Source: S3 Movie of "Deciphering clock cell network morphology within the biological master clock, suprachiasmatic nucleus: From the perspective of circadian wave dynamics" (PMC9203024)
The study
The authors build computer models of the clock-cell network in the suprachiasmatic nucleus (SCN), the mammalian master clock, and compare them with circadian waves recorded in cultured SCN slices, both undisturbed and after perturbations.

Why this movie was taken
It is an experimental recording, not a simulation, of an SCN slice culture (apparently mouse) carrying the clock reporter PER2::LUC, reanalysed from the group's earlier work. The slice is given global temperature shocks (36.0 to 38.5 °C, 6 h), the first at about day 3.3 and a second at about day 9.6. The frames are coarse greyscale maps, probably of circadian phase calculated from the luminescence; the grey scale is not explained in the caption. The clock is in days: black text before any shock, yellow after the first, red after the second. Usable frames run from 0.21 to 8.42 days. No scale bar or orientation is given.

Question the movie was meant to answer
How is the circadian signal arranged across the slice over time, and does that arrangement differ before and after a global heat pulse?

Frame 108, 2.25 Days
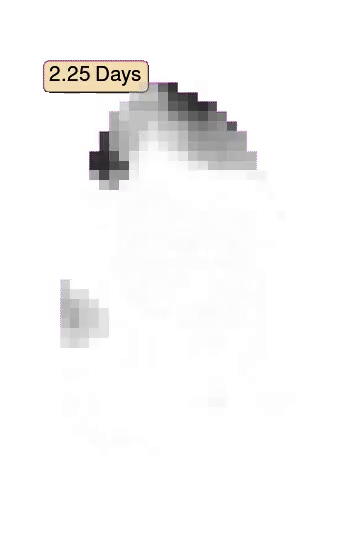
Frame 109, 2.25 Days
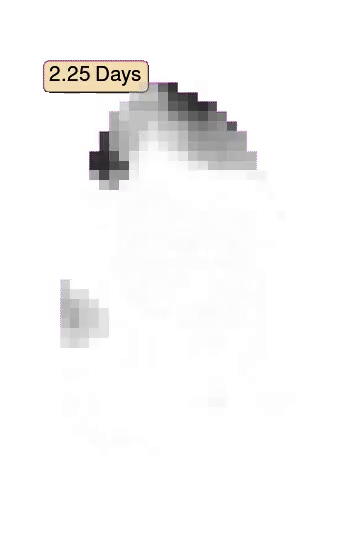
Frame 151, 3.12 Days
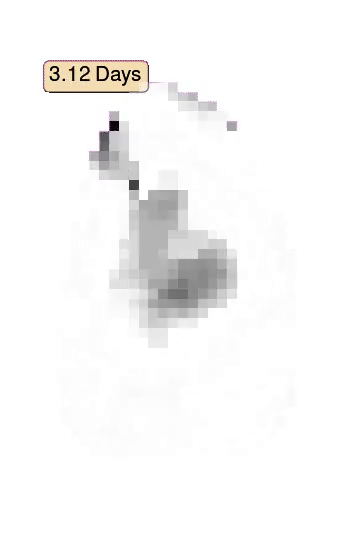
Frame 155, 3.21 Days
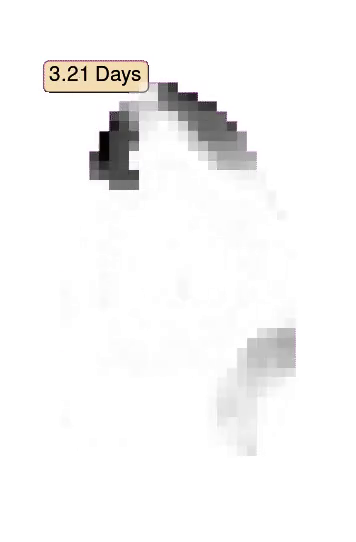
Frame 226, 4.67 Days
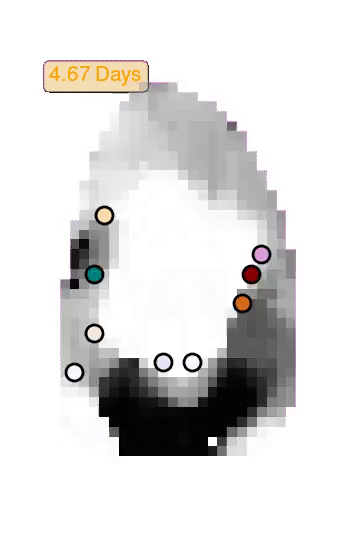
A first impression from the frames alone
The core's lost cycle appears as a wave break, with circles at the break. Seen: in the kymograph the cap's dark stripe near 3.2 to 3.6 d stops before reaching the core. The core's next dark stripe then joins the cap's following one, leaving the cap one stripe ahead. Circles cross the sampled line at that break around 3.5 to 3.8 d. Established: in a continuous phase field, a cycle can be lost between two sites only if a phase singularity crosses the path between them. Inference: the slip was a local topological event at the cap-core junction, not a smooth delay of the whole core. The notes report the slip and the circles but do not link them.

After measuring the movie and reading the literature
Heat shock costs the clock's core one cycle
After a six-hour warm pulse the middle of one cultured brain-clock slice slips behind its top until it is one full daily cycle short, with phase defects lining the border between them, but the defects could not be shown to time the slip.

The test that would prove the reader's link did not pass. If singularities timed the slip, circles should sit by the border paths specifically when the cycle difference changes. They do so on 6 of 9 paths, but equally when all flips are moved by -2, +6, +8, +10 or +18 frames. Charges could not be read, and raw luminescence is not supplied.

What is seen is solid but modest. In this one slice 63 of 63 core cells complete eight dark onsets and 59 of 72 cap cells nine. The exceptions in the cap run both ways, and the bottom is mixed, so the claim is kept to cap against core. The cap leads by about 0.2 cycle beforehand, 0.65 at frame 175, 0.80 at 201, back to 0.71 at 249, and 0.99 at 393. The core therefore falls behind as a whole, progressively. The reader's contrast between a local topological event and a smooth delay is false: both describe one slip.

A break at the cap-core border is also there. All nine columns gain one cycle between frames 163 and 167, during the pulse, with one missing and one extra flip when endpoints move. Circles first appear at the notch and then on the shoulders. The circles the reader chose, at 3.5-3.8 d, come later, with no lasting change on the main paths. An outward sweep is a reasonable picture, but the order is not significant (p = 0.07 or 0.20). Round the whole core only 12 of 24 paths end at +1, so no closed ring of slip is claimed.

The source's S2 Fig, now opened, weakens both novelty and my timing. It already plots 13 singularities along the shell-core border after the shock and tracks that skirt the core. Its colours show cap and core close in phase by the short way at the top, and the long way at the right and bottom. By eye that does not fit the grey frames at 3.4-3.55 d. I could not resolve this, and it may mean my interpolated phase misplaces the tear.

No hidden cycle appears in the display: 0 of 63 core cells dip, while 72 of 72 cap cells go dark. Unshocked slices in S1 show no slip, and in simulation S4 many singularities leave left top, middle and core with equal counts.

Cause is inferred. Jeong 2016 describes full-range resetting, phase bubbles and their collapse, probably in this same slice. What remains new is the cycle count and gradual lag.

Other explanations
1. Time and place of the break are artefacts of phase estimation or of my interpolation between saturated greys (about 35%). For: S2 Fig a conflict; cap onset at 154 is early before the shock label at 161; computed points match circles poorly. Against: 9 of 9 columns agree. The final one-cycle deficit does not depend on this.
2. The border tears at once with no travelling defects (about 40%, given a break). Flips span 4 file frames (2 h). Outward order from the notch is not significant: permutation p = 0.07 with the centre fixed, 0.20 with it free.
3. Pairs nucleate at the notch and sweep outwards (about 35%, given a break). Circles go from notch to shoulders at frames 161-165, but identity and charge are untracked.
4. A hidden weak core cycle (about 8%). 0 of 63 core cells fall below grey 230 in frames 155-177, whereas 72 of 72 cap cells go dark. This excludes a displayed cycle only; raw amplitude is untested.
5. One singularity causes the slip at 3.5-3.8 d, as the reader implies (about 5%). No lasting change then on the nine main paths.

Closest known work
PMC4759822 (Jeong 2016, opened in parts) is the nearest. Same group, same 38.5 C 6 h pulse, stated source of the data. Its Fig 3 legend and text describe an oval wave converging on the middle, a pulse, out-of-phase 'phase bubbles', collapse on day 7-8 and a second pulse between day 9 and 10, which is probably this slice (inference). It already has a space-time plot of bubbles, antiphase traces inside and outside a bubble, and (Fig 2) a singularity visible in a space-time plot. I saw legends, not images. Left as new: the count of 8 against 9 cycles and the gradual 0.2 to 1.0 lag.
PMC3178639 (abstract only): shifted and unshifted SCN components after a light delay; no singularities.
PMC6097603 and PMC10507122 (abstracts only): phase defects in model cilia; singularities as wave dislocations in optics.

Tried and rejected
- Circle-to-flip timing: 6 of 9 at zero shift, matched at five other shifts; no specific link.
- Outward sweep order: p = 0.07 and 0.20; withdrawn as a finding.
- Winding from interpolated phase: 31% of 516 circles within 1.6 cells against 11% for random points; not used for positions.
- Closed ring of cycle loss round the core: 12 of 24 radial paths at +1; not established, nor is loss relative to the bottom.
- Junction radials: of 7 paths towards the cap (315 to 45 degrees), all flip at 163-169, but two gain a second flip later (173, 193) and one has pre-shock flips.
- Circle colour as charge: unreliable. Near-white circles are missed; three detections are the time label.

